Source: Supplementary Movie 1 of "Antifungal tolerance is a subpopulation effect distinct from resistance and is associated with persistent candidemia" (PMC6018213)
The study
The authors compare Candida albicans isolates in the antifungal drug fluconazole, which is fungistatic, at concentrations above the minimal inhibitory concentration (MIC). They use disk assays, liquid cultures, colony scanning and time-lapse microscopy of microcolonies.

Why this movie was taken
It is one of four matching time-lapse videos, each of a different isolate; this one is isolate P87. Log-phase cells were placed in liquid casitone medium with 10 µg/ml fluconazole, about 20-fold above the MIC, in concanvalin A-coated glass-bottomed wells at 30 °C. The image is a single greyscale transmitted-light panel taken with a 10x objective; there is no fluorescent marker. The methods give one image per hour for up to 48 h, but the file has about 36 distinct frames and no printed clock or scale bar, so its exact time span is unsure.

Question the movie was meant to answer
What do individual cells and the microcolonies they form do over time in this drug concentration, and do they all behave alike?

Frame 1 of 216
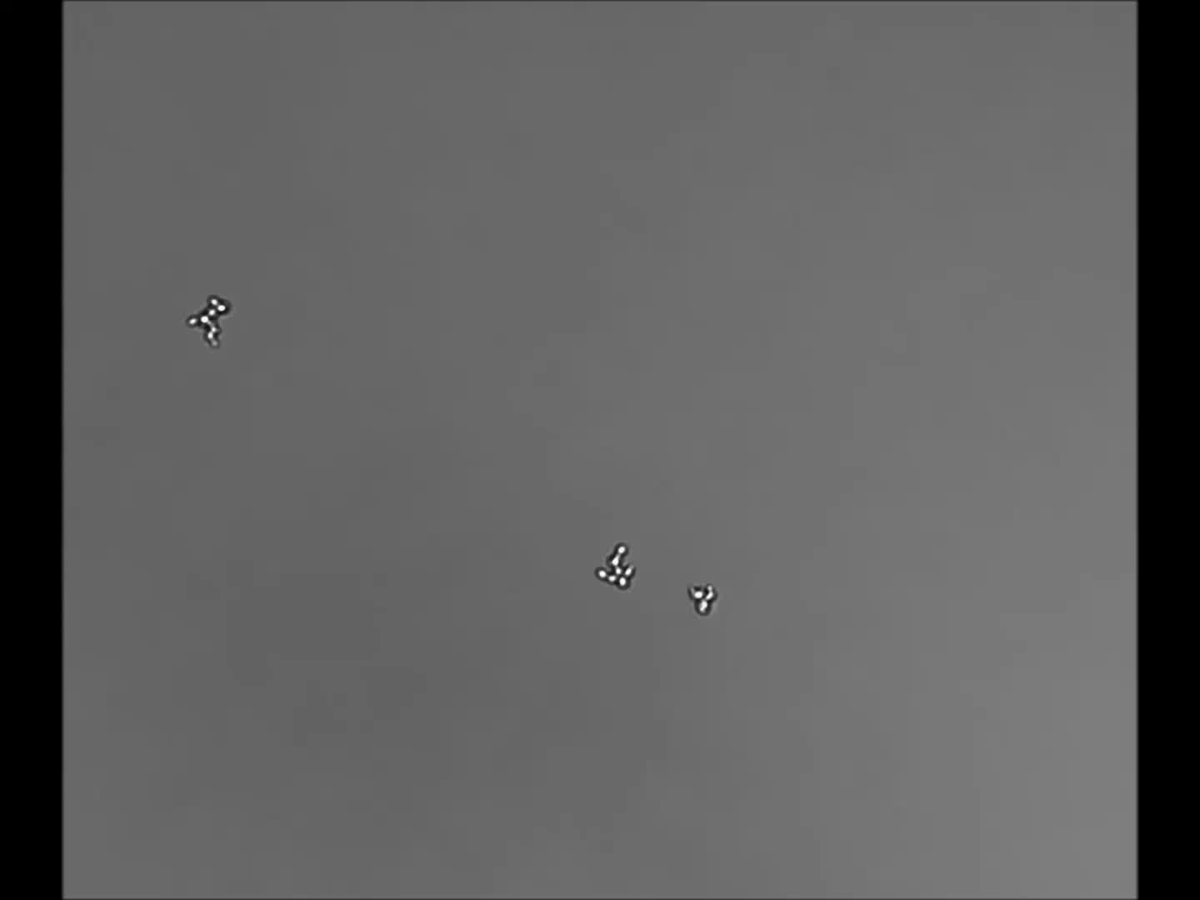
These are Candida albicans cells growing as budding yeast, and they are meeting fluconazole at about 20 times the MIC. A yeast normally builds a daughter by polarised secretion of wall and membrane, and this needs a steady supply of ergosterol. Fluconazole inhibits Erg11, the lanosterol demethylase, so ergosterol runs down and altered sterols, including a toxic diol, build up. From other work, this slows or stops division without promptly killing the cells. Because existing sterol is diluted only as cells grow, a few divisions may still occur before the block bites. The movie asks whether every cell lineage then stalls, or whether some keep dividing slowly despite the drug.

At this point the field holds three well-separated microcolonies: two of roughly seven or eight cell bodies and one of about three to five, counting probable buds. Their rounded to oval cells sit in short, branched chains, as expected when daughters stay next to their mothers, and none has formed a hypha. The cells are bright-centred and sharply outlined, so they look intact, although transmitted light cannot prove viability. One frame cannot tell whether the size difference reflects growth rate or how many attached cells each group started with, so these clusters are the baseline for each lineage.

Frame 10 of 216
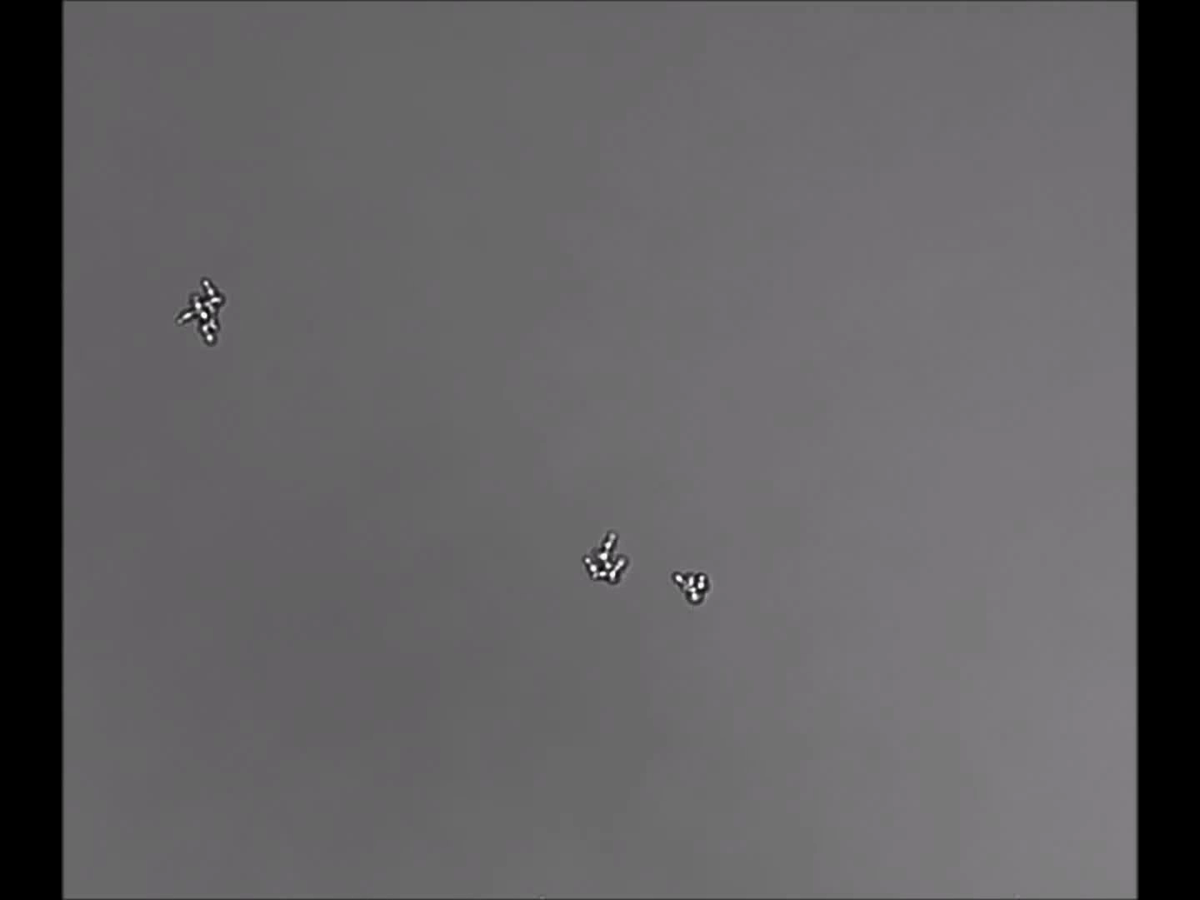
All three lineages are still adding bud material, so fluconazole has not yet stopped polarised growth. Each microcolony is slightly larger and more branched: the most isolated one has extended at several tips, the middle one has longer arms flanking its base, and the smallest now shows a clear outward projection and about five or six bodies. The gain is less than a doubling, over what is probably one imaging step of about an hour. Existing ergosterol probably still supports this growth, since blocking Erg11 stops new synthesis but does not remove sterol already in the membrane. Slow growth that tolerates the drug would look the same this early.

Several peripheral cells look more elongated, which could be buds still attached to their mothers or early slowing of separation; a slight focus change could add to this. There are no long hyphae, and no lineage has clearly stalled. The clusters shift together, so that displacement is field drift.

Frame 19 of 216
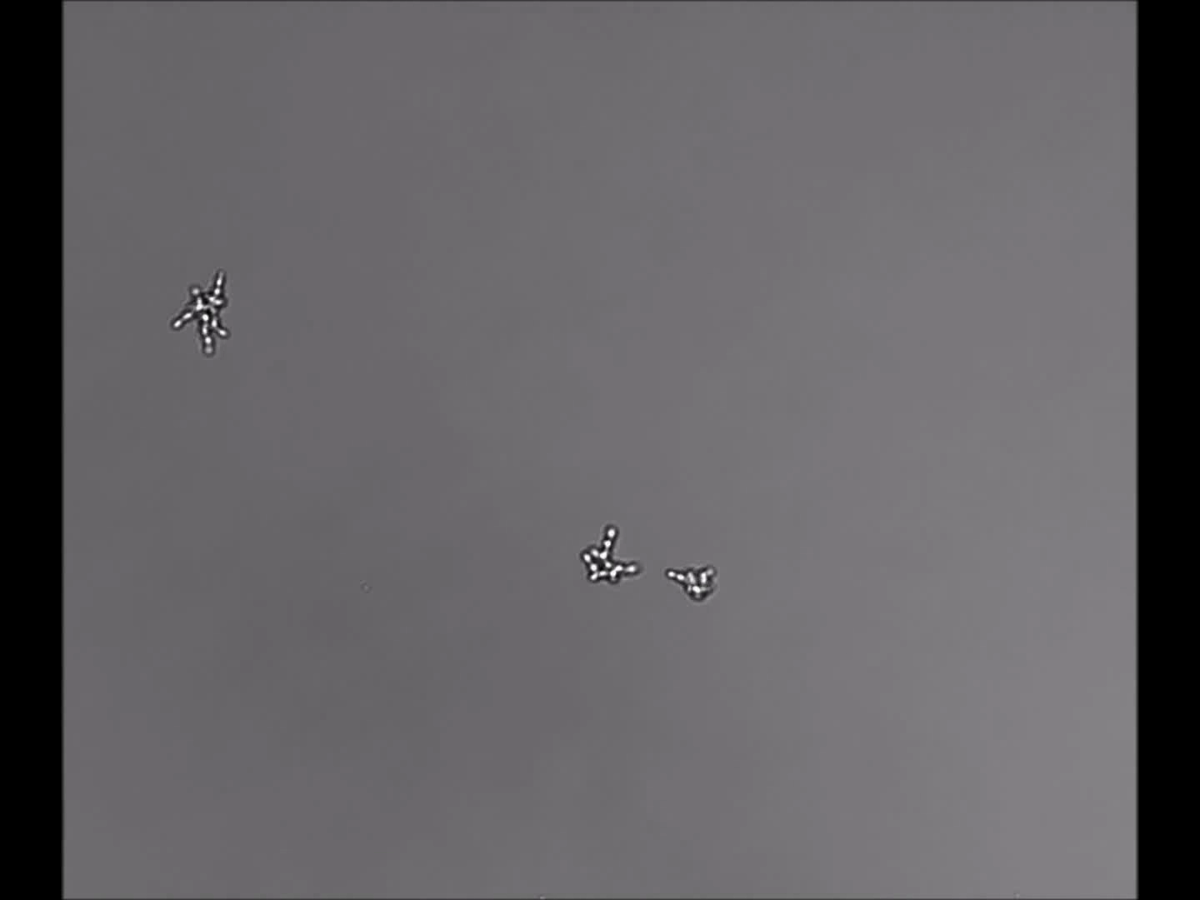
All three lineages are still growing and budding, and most of the new material appears at the outer ends of their chains. The isolated microcolony has longer upper, lower and side arms, with a new side bud near its lower end. The middle one has extended an arm toward its smaller neighbour, which has lengthened its own projection in return, probably by chance. The gain is again less than a doubling, so the remaining membrane sterol probably still supports secretion at bud tips, though drug-tolerant growth remains possible.

The arms look like beads separated by constrictions, so these are attached yeast or short pseudohyphal-like cells rather than hyphae. Daughters apparently bud away from their mothers without separating, which strengthens the earlier reading of attached buds. Incomplete septum breakdown under drug could cause this, but so could this isolate's normal habit; there is no drug-free comparison. Some arms have also swung outward, probably pushed by growing neighbours or only loosely held to the glass.

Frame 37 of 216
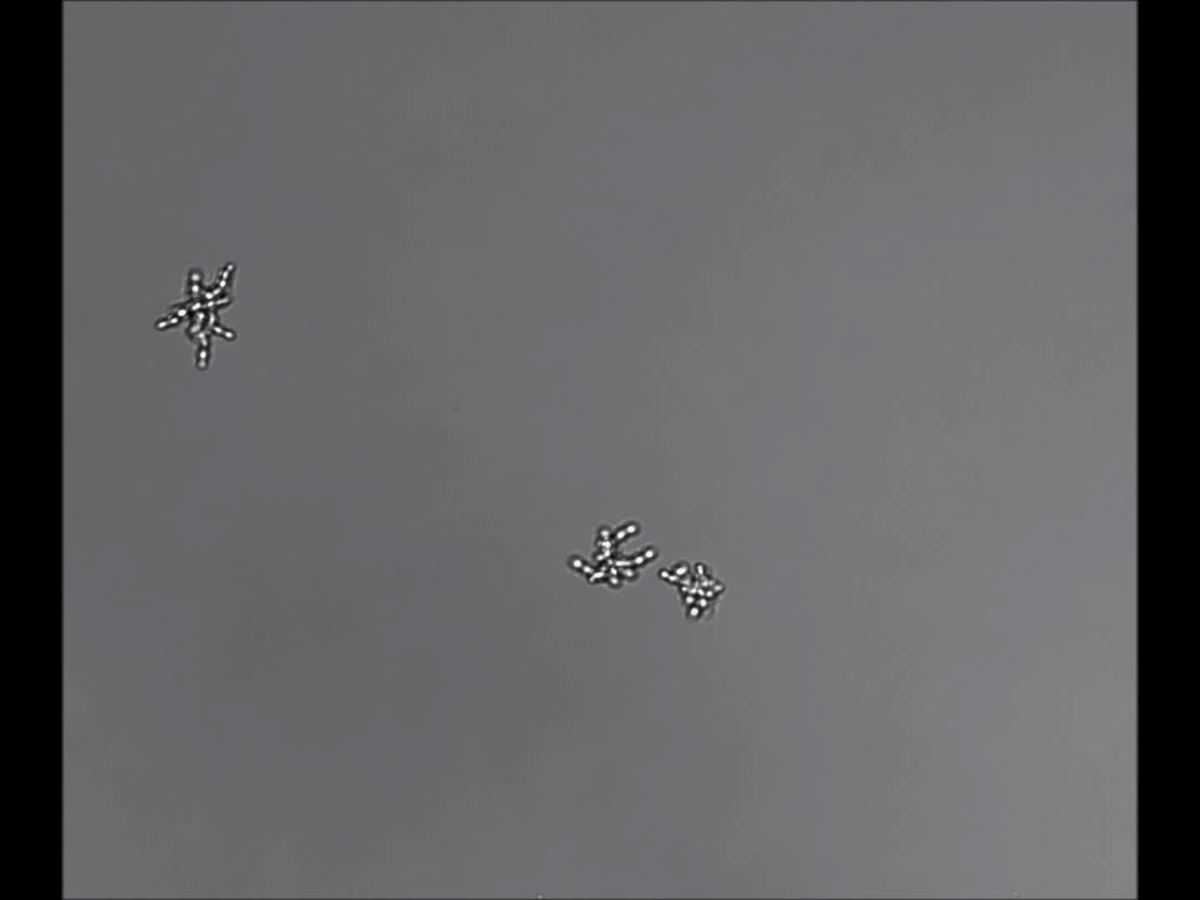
All three lineages are still dividing, and older cells within the chains now seem to be budding again as well as the tips. The smallest microcolony shows this best: its compact body with one projection has put out buds on several sides, reaching roughly a dozen bodies. The isolated colony has raised a second upper arm and lengthened its other arms, while the middle one has extended a lower side arm and filled in its base.

The smallest group has probably at least doubled since the start, so its small size reflected fewer starting cells rather than a stalled lineage. Each doubling without new synthesis would roughly halve the ergosterol per cell, so carry-over alone is becoming a weaker explanation, though a few divisions remain possible on it. Cells may instead be tolerating altered sterols or retaining some Erg11 activity; these images cannot distinguish the two. The chains remain beaded and attached, with no hyphae or visible lysis.

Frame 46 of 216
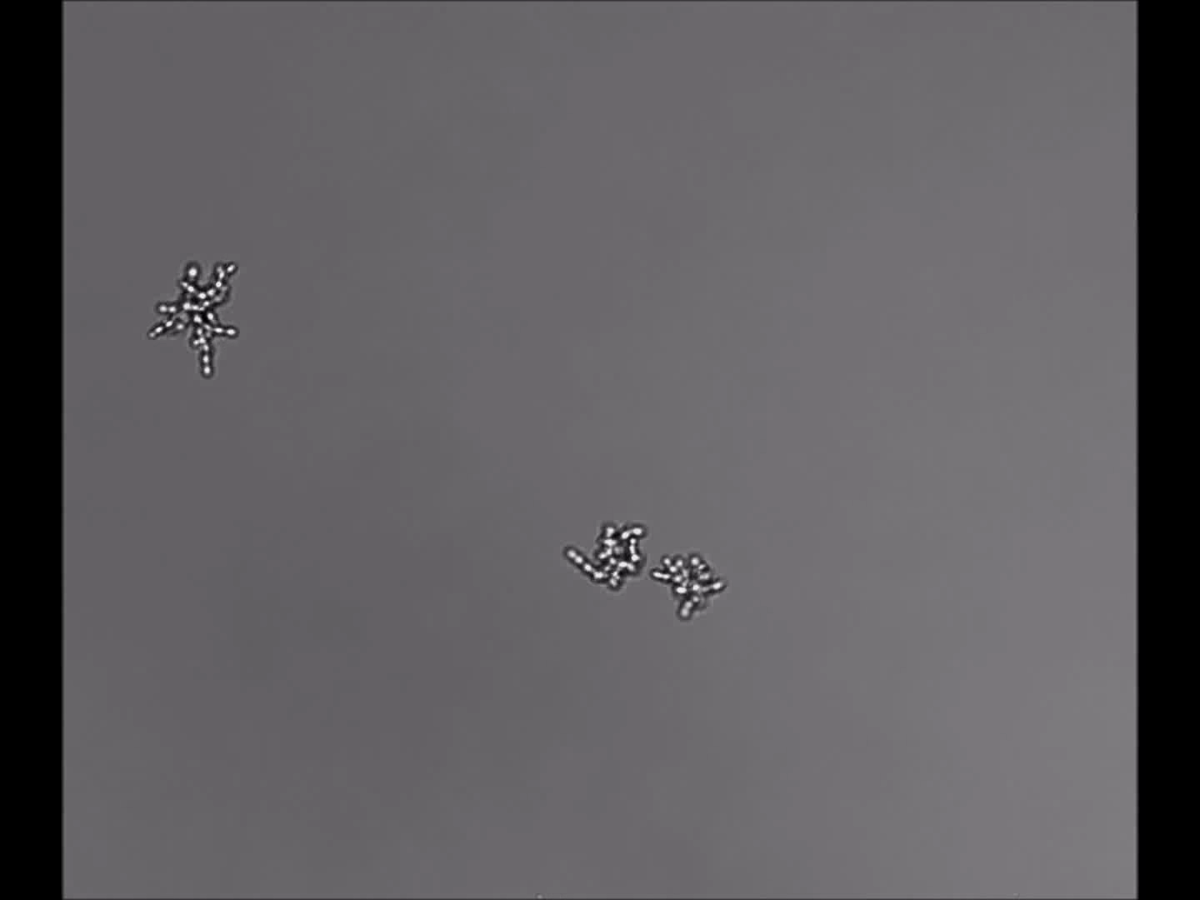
All three lineages keep budding, but the gain is modest and much of the change is chains rearranging as cells are added. The isolated colony grows most clearly: its upper arm now ends in a fork, a second arm stands out on one flank, and its lower chain is slightly longer. The fork suggests that two cells near that tip are carrying buds, so growth there is branching as well as extending.

In the middle colony, the arms facing the smaller group have folded into a denser body while the opposite arm has straightened and lengthened. Walled cells cannot retract, so the chains have probably swung at their septal junctions, pushed by new buds and only loosely held by the coated glass. This supports chance rather than attraction for the earlier approach between neighbours. The smallest group's arms have splayed outward. Overlap makes cell counts unreliable, so this interval cannot show whether division is slowing; no lineage has clearly stopped.

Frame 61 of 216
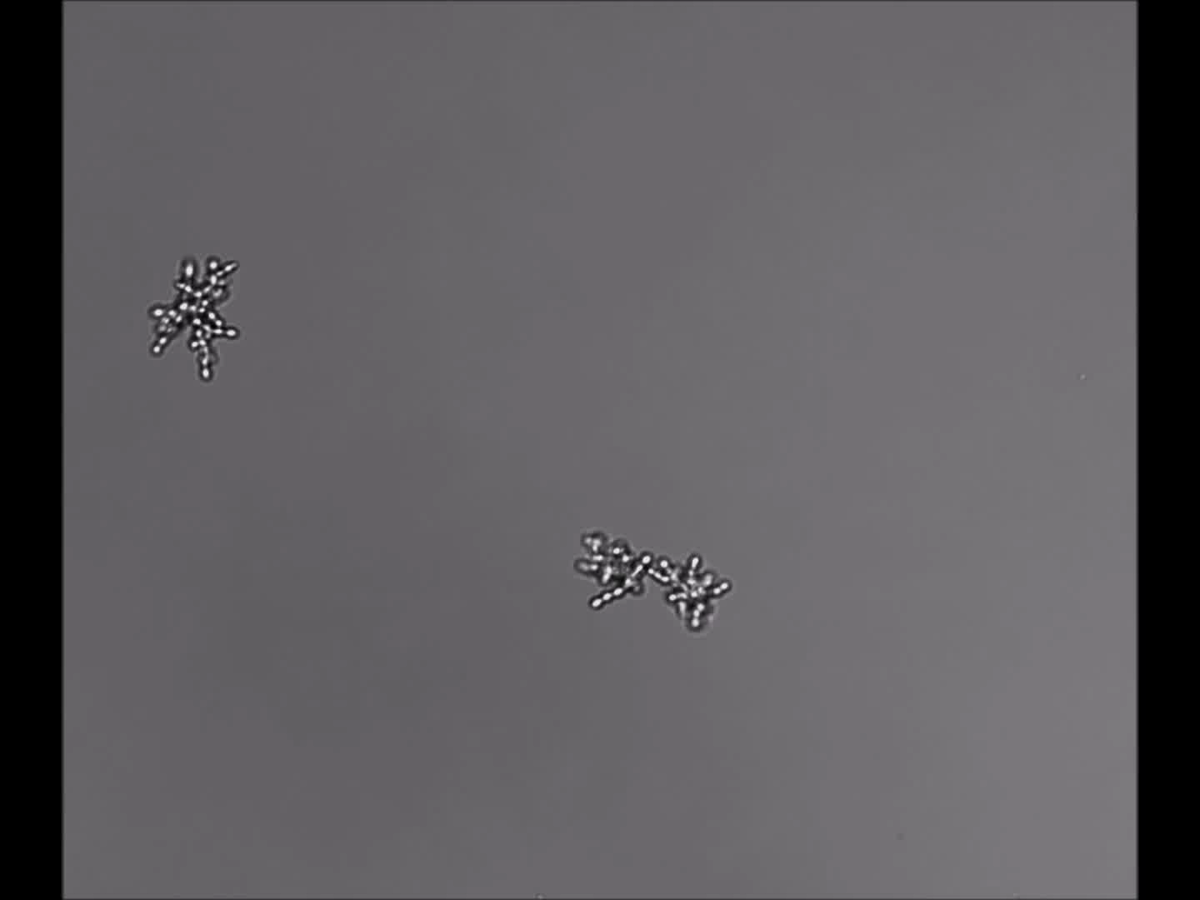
The lineages are still adding cells, most clearly the smallest one. Its lower part is fuller and its arms now radiate in a star, while the isolated colony has filled in between its arms on one flank. Both keep their beaded, attached form, so budding without separation continues under the drug. The isolated colony covers about 16% more area over what is a single imaging step, probably an hour. That fits slowing division but cannot separate tolerance from sterol carry-over.

The middle colony has mainly turned: its long straight arm has swung through a large angle, and other branches have changed position with it. The change is too large and abrupt for growth alone, so the cluster probably pivoted or rolled on a weak attachment to the glass. Some of its cells now look blurred, probably because they lie above or below the focal plane, so its outline is a poor measure of growth. The turn also brings a branch up against the smaller group, so their meeting reflects movement as well as growth, and apparent contact could be overlap in projection.

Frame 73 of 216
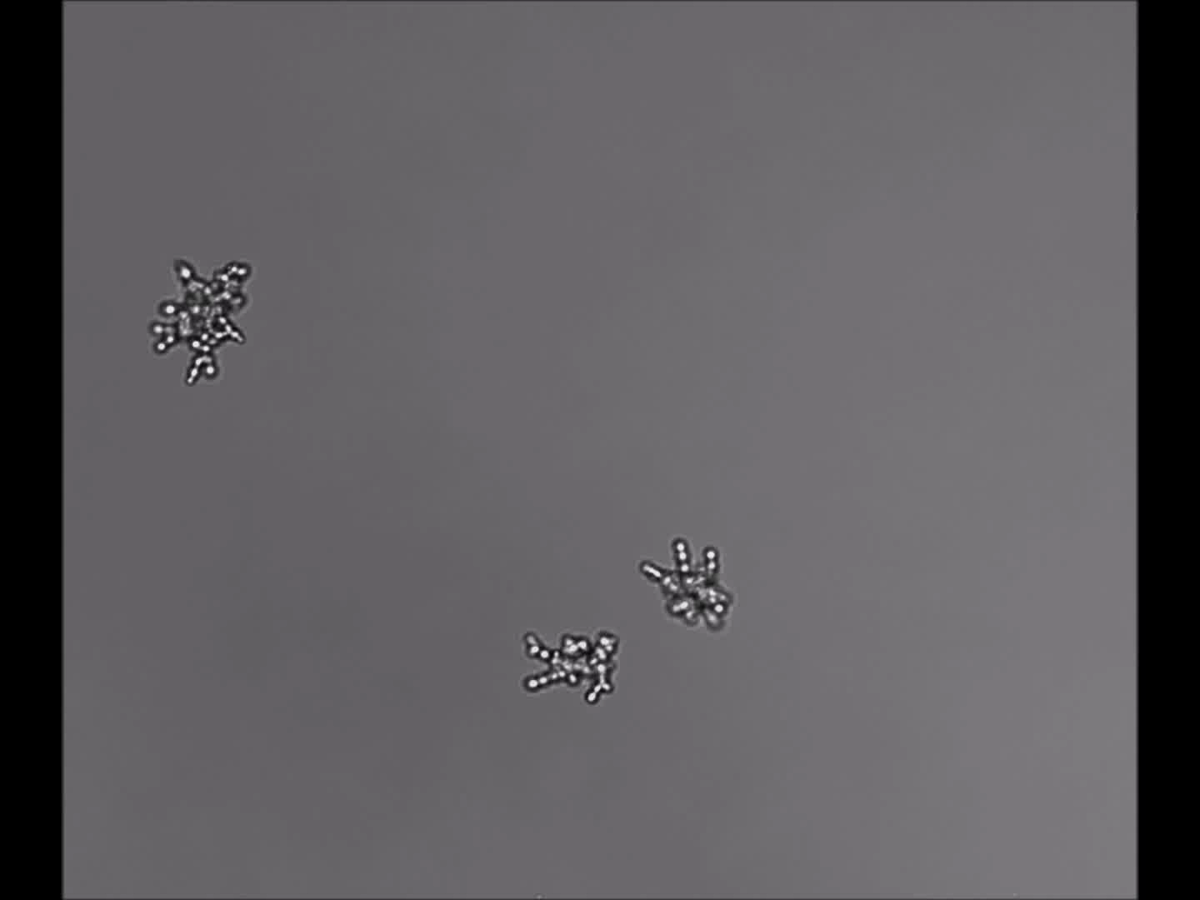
The middle microcolony has come loose from the glass and settled a short distance away as one unit, while the other two stay in place, so this is not field drift. Most of the move happens early; afterwards the colony only turns slightly. Liquid movement probably carried it once its concanavalin A anchorage failed. Its neighbour was not dragged along, so their apparent contact was at most weak. The chains survived the move without visible fragmentation, which strengthens the view that mothers and daughters remain joined at their septa rather than merely lying side by side.

Budding continues under fluconazole. The smallest colony now carries two upright beaded arms, one clearly longer, although some tilting may contribute. The isolated colony is denser at its core, and its lower arm now ends in a fork, consistent with new side budding. The moved colony also shows a forked lower arm, but its changed orientation makes growth hard to judge. No lineage has visibly stopped or lysed, so sterol carry-over becomes a less complete explanation, though it is not excluded.

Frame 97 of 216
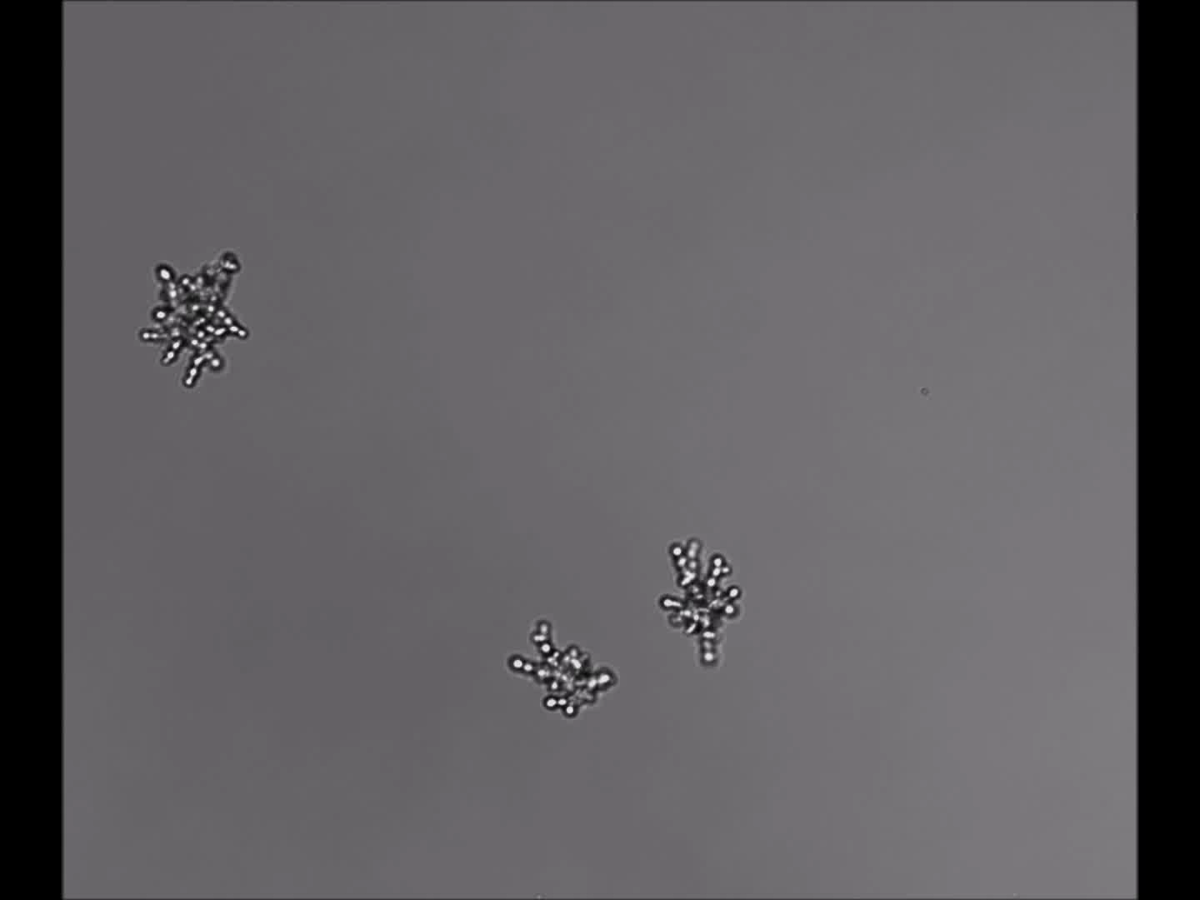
Budding is slowing under fluconazole, and the lineages no longer gain equally. The smallest colony still grows most clearly: its upright arms now end in forks, and short arms with paired tips stand out on its flank, so cells behind the tips are probably budding as well. Its new downward chain of about three bodies appears too quickly to be all new growth; the colony probably rolled or a chain swung into view. The isolated colony has lengthened its flank arms into a fuller star, but its area rises only about 10% over two images, where the first two images nearly doubled it.

The middle colony turns early and then holds its new position, so its anchorage is still weak. Once it is still, its arms and tips match from one image to the next with no clear new bud, so its division has probably slowed first. Blurred cells in all three suggest they are stacking in depth, which hides some divisions. I see no lysis or hyphae. Slowing spread across the colonies fits falling ergosterol and accumulating altered sterols better than sustained tolerant growth, although crowding in depth could also lower the visible gain. No single branch is escaping.

